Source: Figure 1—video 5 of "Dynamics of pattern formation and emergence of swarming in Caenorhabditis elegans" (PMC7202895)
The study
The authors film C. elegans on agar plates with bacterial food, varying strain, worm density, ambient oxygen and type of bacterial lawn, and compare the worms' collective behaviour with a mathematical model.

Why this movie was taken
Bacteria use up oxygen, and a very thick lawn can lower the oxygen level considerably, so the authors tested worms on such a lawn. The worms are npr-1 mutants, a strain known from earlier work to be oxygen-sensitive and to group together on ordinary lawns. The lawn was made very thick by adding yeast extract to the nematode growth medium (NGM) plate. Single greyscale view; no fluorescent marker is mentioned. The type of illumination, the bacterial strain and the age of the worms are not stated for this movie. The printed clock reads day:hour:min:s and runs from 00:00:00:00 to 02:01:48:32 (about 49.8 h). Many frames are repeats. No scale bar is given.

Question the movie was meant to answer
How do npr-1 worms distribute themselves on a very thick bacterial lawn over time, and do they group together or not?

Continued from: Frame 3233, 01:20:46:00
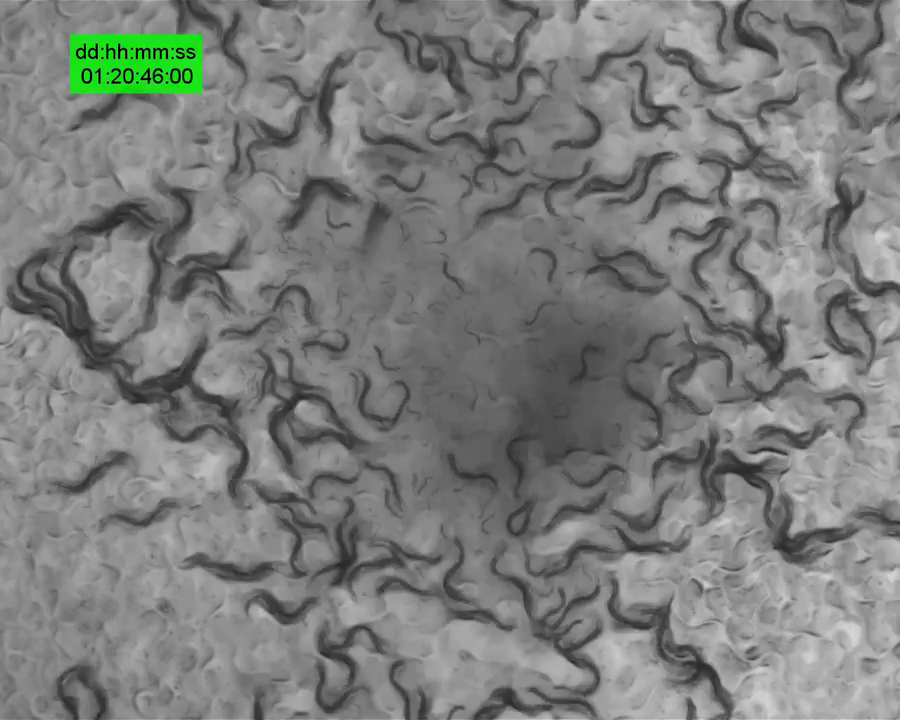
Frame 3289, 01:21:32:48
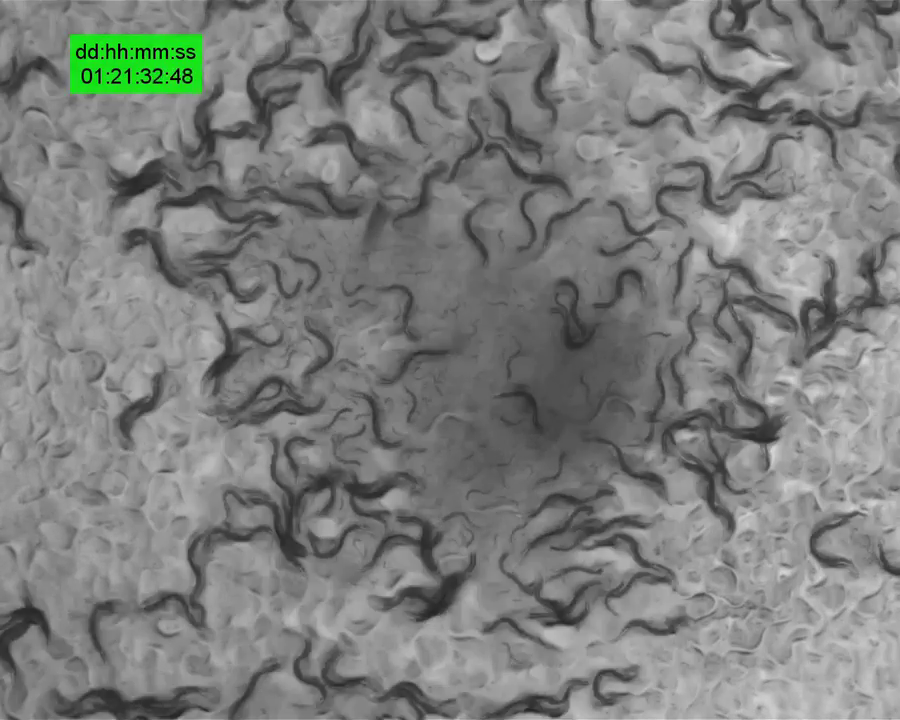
The worms keep feeding inward around the last thick bacteria, while the group outside the ring collapses toward it and then rebuilds at its corner. The loop beyond the patch's inner end flattens by 20:57 into a strand of parallel worms reaching the upper inner corner. That strand shortens and loosens by 21:15. A looped tangle stands at the corner again by 21:21, a strand of parallel bodies points out onto grazed ground by 21:26, and a compact knot remains at 21:32. Worms are thus repeatedly drawn back to the rim, probably by food or lower oxygen near thicker bacteria, yet keep clumping at the edge of thinned lawn, where contact probably holds them briefly. Chains also form on grazed ground toward the lower interior.

On the ring, a tangle on the border side of the core at 21:10 is gone by 21:15, and a smaller bundle lies there by 21:32. Larger worms appear in or beside the core at every sampled time after 20:46, singly or a few together, so visits are frequent. The core stays dark and sparsely used, so feeding at the rim or low oxygen could still limit settling.

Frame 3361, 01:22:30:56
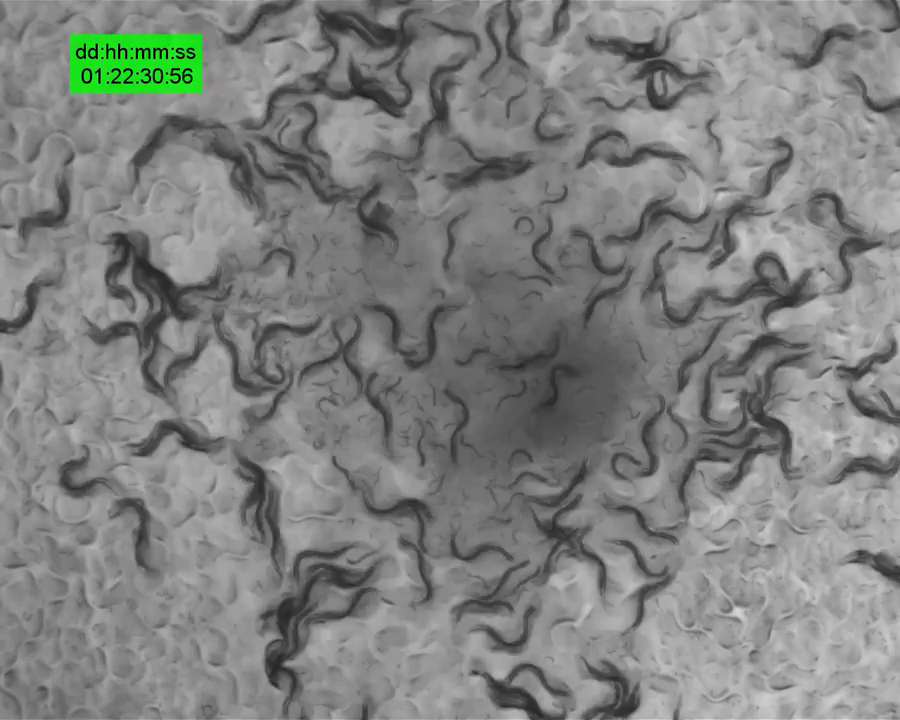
The worms keep grazing in a ring around the last thick bacteria, but the groups they form on and beside it remain short-lived. Toward the border, a compact bundle at 21:39 opens by 21:50 while a triangular tangle appears farther out; that is gone by 22:01. Loops follow, then branched and side-by-side packs by 22:30. Rebuilding in one zone with changing shapes suggests that food, and perhaps oxygen, keeps worms there while contact holds them only briefly.

Groups also keep re-forming on the paler ground at the inner end: a loop at 21:50 loosens by 22:01, and a dense bundle stands there by 22:30.

The core's dark area contracts a little, as rim grazing would predict. Larger worms visit it intermittently; none is evident there at 22:01 or 22:13, while two lie apart by 22:30. They reach it readily but still do not aggregate on the thickest bacteria, consistent with low oxygen weakening grouping, though oxygen is unmeasured.

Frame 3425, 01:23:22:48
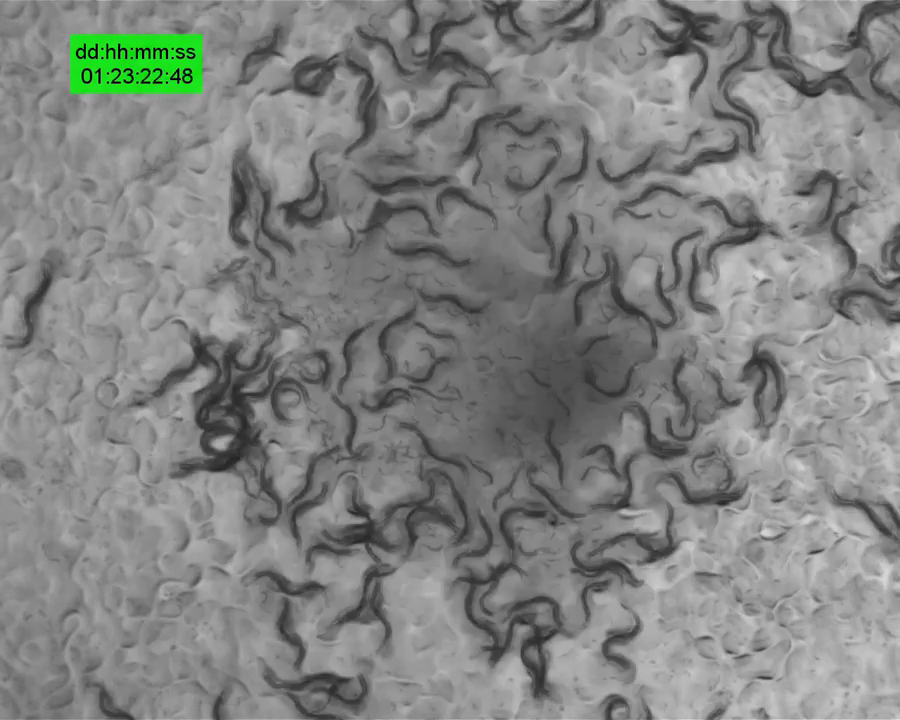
The larger worms are narrowing the feeding ring, leaving grazed ground and moving onto what remains of the smooth patch. By 23:22 slender and thick worms lie well inside the old rim on several sides, mostly singly or loosely crossed. The coarsely pitted lawn beyond the inner end holds little more than one straggler outside the rim tangle. They are probably following the retreating food, although lower oxygen near dense bacteria could draw them the same way.

Groups still turn over at the margin. The inner-end bundle loosens by 22:48 and is sparse by 23:06, yet a compact, looped tangle stands at that end by 23:22. Toward the border, a long strand of parallel worms at 23:06 has broken up by 23:17, when a dense bar lies farther along the rim; that too is gone five minutes later.

Several larger worms cross the core at 22:48 and 23:17 without clumping. Tight contact thus keeps forming mainly over thinned lawn, consistent with higher oxygen promoting grouping there, but crowding at a shrinking food edge could suffice.

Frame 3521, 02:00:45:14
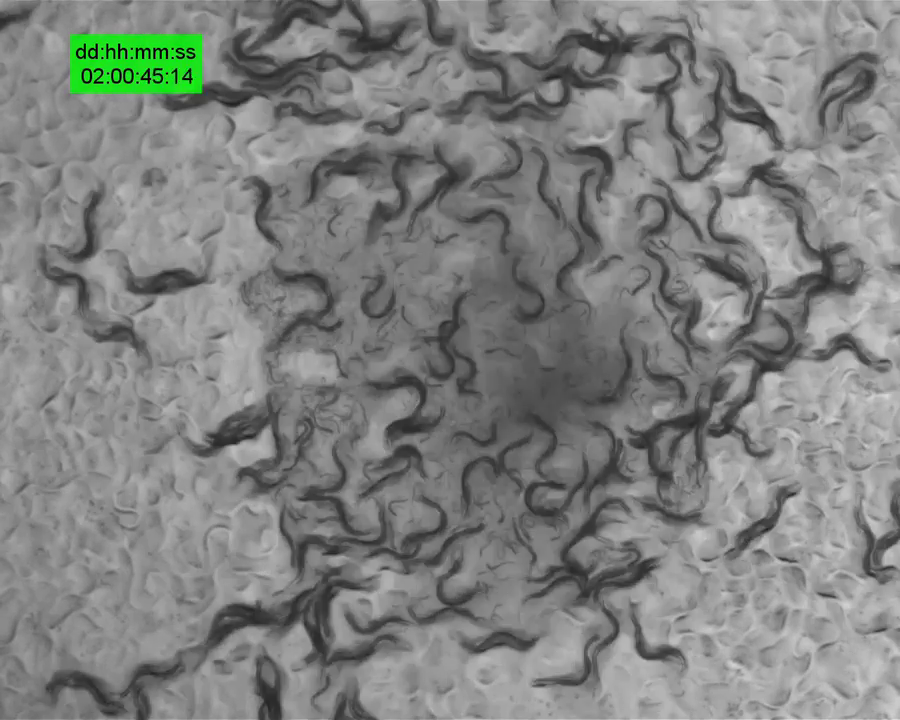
The larger worms are pressing the feeding ring onto a still smaller remnant of thick bacteria, while contacts often take the form of chains and open networks. The dark core contracts by 00:45, and worms lie around nearly all of it, as continued grazing would predict. Large worms still enter it singly, at 00:04, 00:15 and 00:33, without a group forming there.

The inner-end tangle is gone by 23:35. On the border side, a dense bar at 23:35 opens by 23:51, when a compact tangle stands against the core's upper edge; that too is gone by 00:04. Tight contact therefore does not need thinned lawn. It still occurs there: beyond the inner end, worms lie packed side by side at 00:15 and draw into a knot by 00:20, which has dispersed by 00:27.

By 00:45 a looped network spans the border side, and a long strand extends from the lower rim across grazed ground. Worms leaving depleted food probably meet and briefly align while searching, with oxygen a possible, unmeasured influence. Small, thin animals, probably larvae, remain scattered through the remnant, so both sizes now share its last food.

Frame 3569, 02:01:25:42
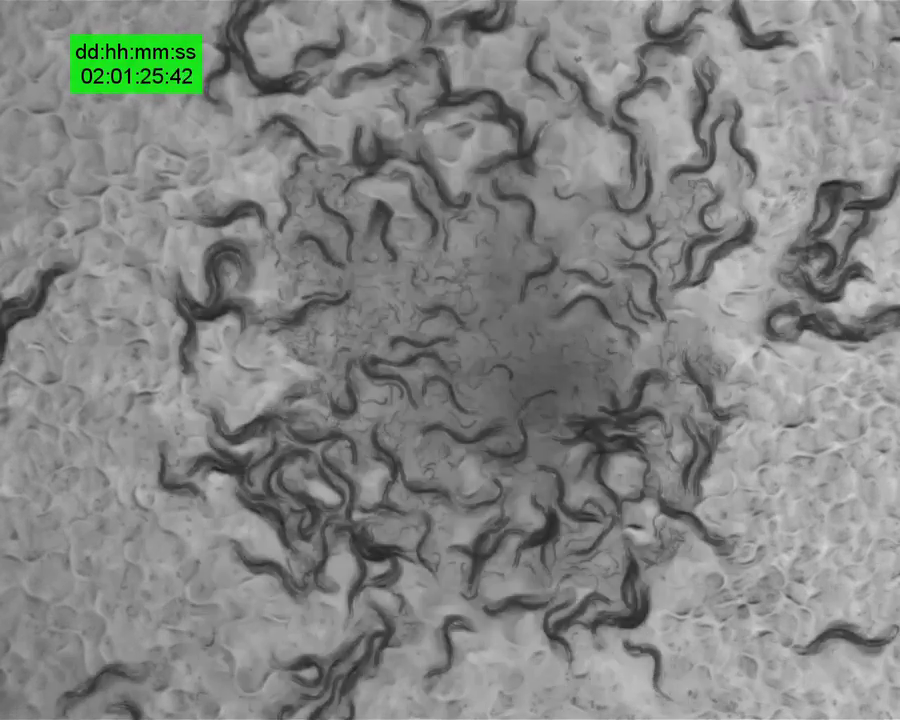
The larger worms are sending a cohesive group off the feeding ring onto grazed ground, while others keep eating into the thick remnant. The looped network on the border side contracts to a U-shaped chain by 00:56, then to a dense bundle reaching outward by 01:02. A knot still links it to the rim at 01:08. By 01:25 its loops and parallel bodies stand apart, across a nearly empty gap. Grouping there lasts over 20 minutes while its shape changes, longer than most recent tangles. Darker material and fine, thread-like animals, probably bacteria and small larvae, lie between the large bodies, in the bend of the U and inside a loop at 01:19. The group may thus hold together around a leftover patch of food, or drag some along, as well as by touch; higher oxygen over thin lawn could add to this.

Groups also form on food: by 01:25 a looped crowd fills the lower inner rim and a tangle presses the core's lower edge, so thinned lawn is not required. Pale gaps open in the remnant's lower side, probably by grazing. Larger worms cross the shrinking core singly or in pairs without clumping, and small, thin animals remain scattered there.

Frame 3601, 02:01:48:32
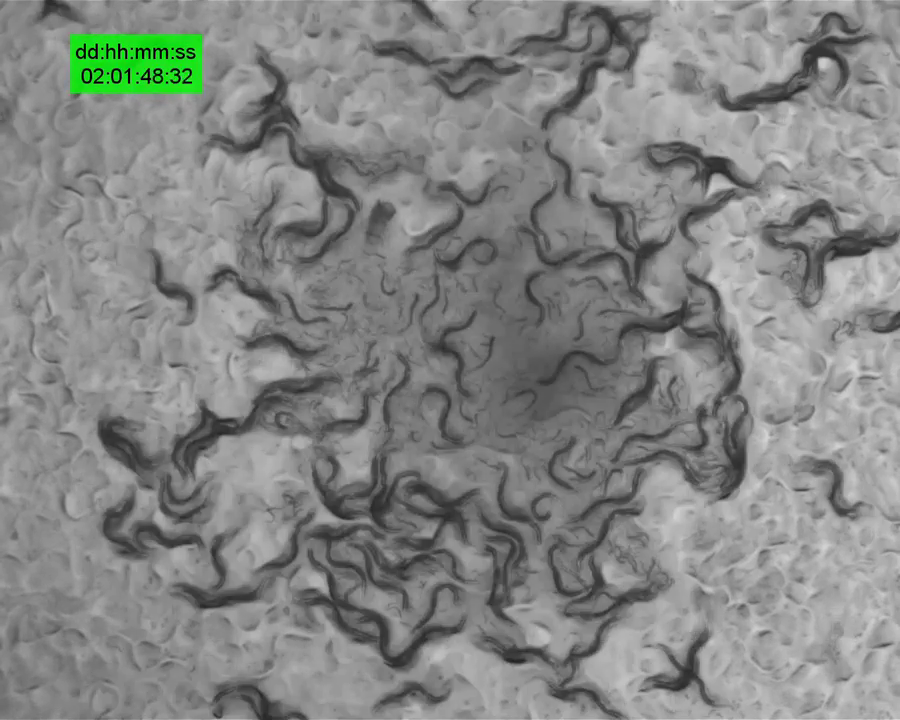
The larger worms end the movie still feeding around the last thick bacteria, with groups changing shape along the rim and beyond it. The tangle against the core's lower edge is gone by 01:31, when a star-shaped one stands at its upper edge; that has opened by 01:37. A chain of worms along the border-side rim recurs through 01:48, and the lower rim carries a broad network.

The group on grazed ground packs into parallel bodies by 01:37, opens into a thinner loop by 01:43 and is branched by 01:48. Grouping there has thus lasted over 40 minutes, though individuals may have exchanged. Its loop at 01:43 encloses material clearly darker than the grazed lawn around it, with fine, thread-like animals inside, probably bacteria and small larvae. The worms may therefore be grouping around a last scrap of food they carry or have not yet eaten; touch and higher oxygen may also help.

Larger worms still cross the dark core without clumping. Over two days these npr-1 worms did group, but mostly in loose, shifting chains and tangles, more conspicuously as the lawn thinned. That fits rising oxygen, unmeasured here, but food loss and worm growth changed alongside it.

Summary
The npr-1 worms graze and breed on respiring bacteria. In other work, worms lacking NPR-1 respond strongly to 21% oxygen and move toward lower levels (PMC4440410). Here they start widely spread, with local crowding. After an early change of view, one dense interior patch loosens into strands by about 6 h, and two moving lines flank a sparsely used area by 12 h. From about 5.5 h worms also gather briefly along the outer margin, and adults' tracks across bare agar grow into new lawn. A wider view after 19:45 shows the lines as parts of a margin around a smooth, thick patch.

Small worms, probably larvae, work over that patch from about 19 h to 31 h. Larger worms predominate by 37:48, probably mainly through growth. From about 39 h to the end they press inward around a dark core whose darkest area roughly halves between 37 and 49 h, leaving pitted, paler lawn behind. Chains, loops and bundles form and break within minutes to an hour along this probable feeding front. Food, mutual contact and perhaps oxygen together seem to set where worms stay.

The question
The movie answers this partly. The worms do group, but no large, compact, lasting aggregate forms in view. Early animals are mostly single or loosely crossed (00:00:00:00, 00:19:05:04). Later, larger worms form networks and bundles around the remaining thick bacteria and on thinned lawn (01:13:47:48, 01:22:30:56, 02:01:48:32), while those crossing the darkest core do not clump. The same study's other films give a contrast: on a fluorescent lawn not described as thickened, npr-1 aggregates merge within about 20 minutes into a dense mass that lasts over two hours, and on lawns under set oxygen, crowded npr-1 worms make thin networks at 7% but thick, compact clumps at 21%. The loose networks here look more like the low-oxygen case, so low oxygen weakening grouping, with recovery as the lawn thins, is a reasonable reading. But oxygen is unmeasured here, worm age, number and food differ and change, and the view shifts twice, so the cause remains open.

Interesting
1. Small and larger worms use the lawn differently: around 19–26 h small animals occupy the smooth patch while larger ones mostly stay at its margin. Larvae may tolerate the conditions better, or simply hatch there. The pattern is fairly sure, the cause unsure. Placing age-matched larvae and adults on lawns mapped with oxygen microsensors would test this.

2. One group persists for over 40 minutes on grazed ground near the end (01:02–01:48 on day two, traceable to the network at 00:45), enclosing darker material and thread-like small animals. Worms may hold together around, or carry, a remnant of bacteria. Persistence is moderately sure; stable membership and the nature of the material are not. Labelled bacteria and marked worms at fixed 7% or 21% oxygen would separate food, contact and oxygen.

3. Adults seed new lawn. One is on bare agar at 05:42 and another near 06:35; tracks appear with each trip and thicken into bacterial ridges by about 12 h, while agar away from them stays nearly clear. By 31 h the once-clear agar in view is covered. That the growth follows the tracks is clear; that worms carried the cells, not merely grooves or moisture for spreading, is probable. Labelled bacteria, and tracks made by bacteria-free worms, would test it.

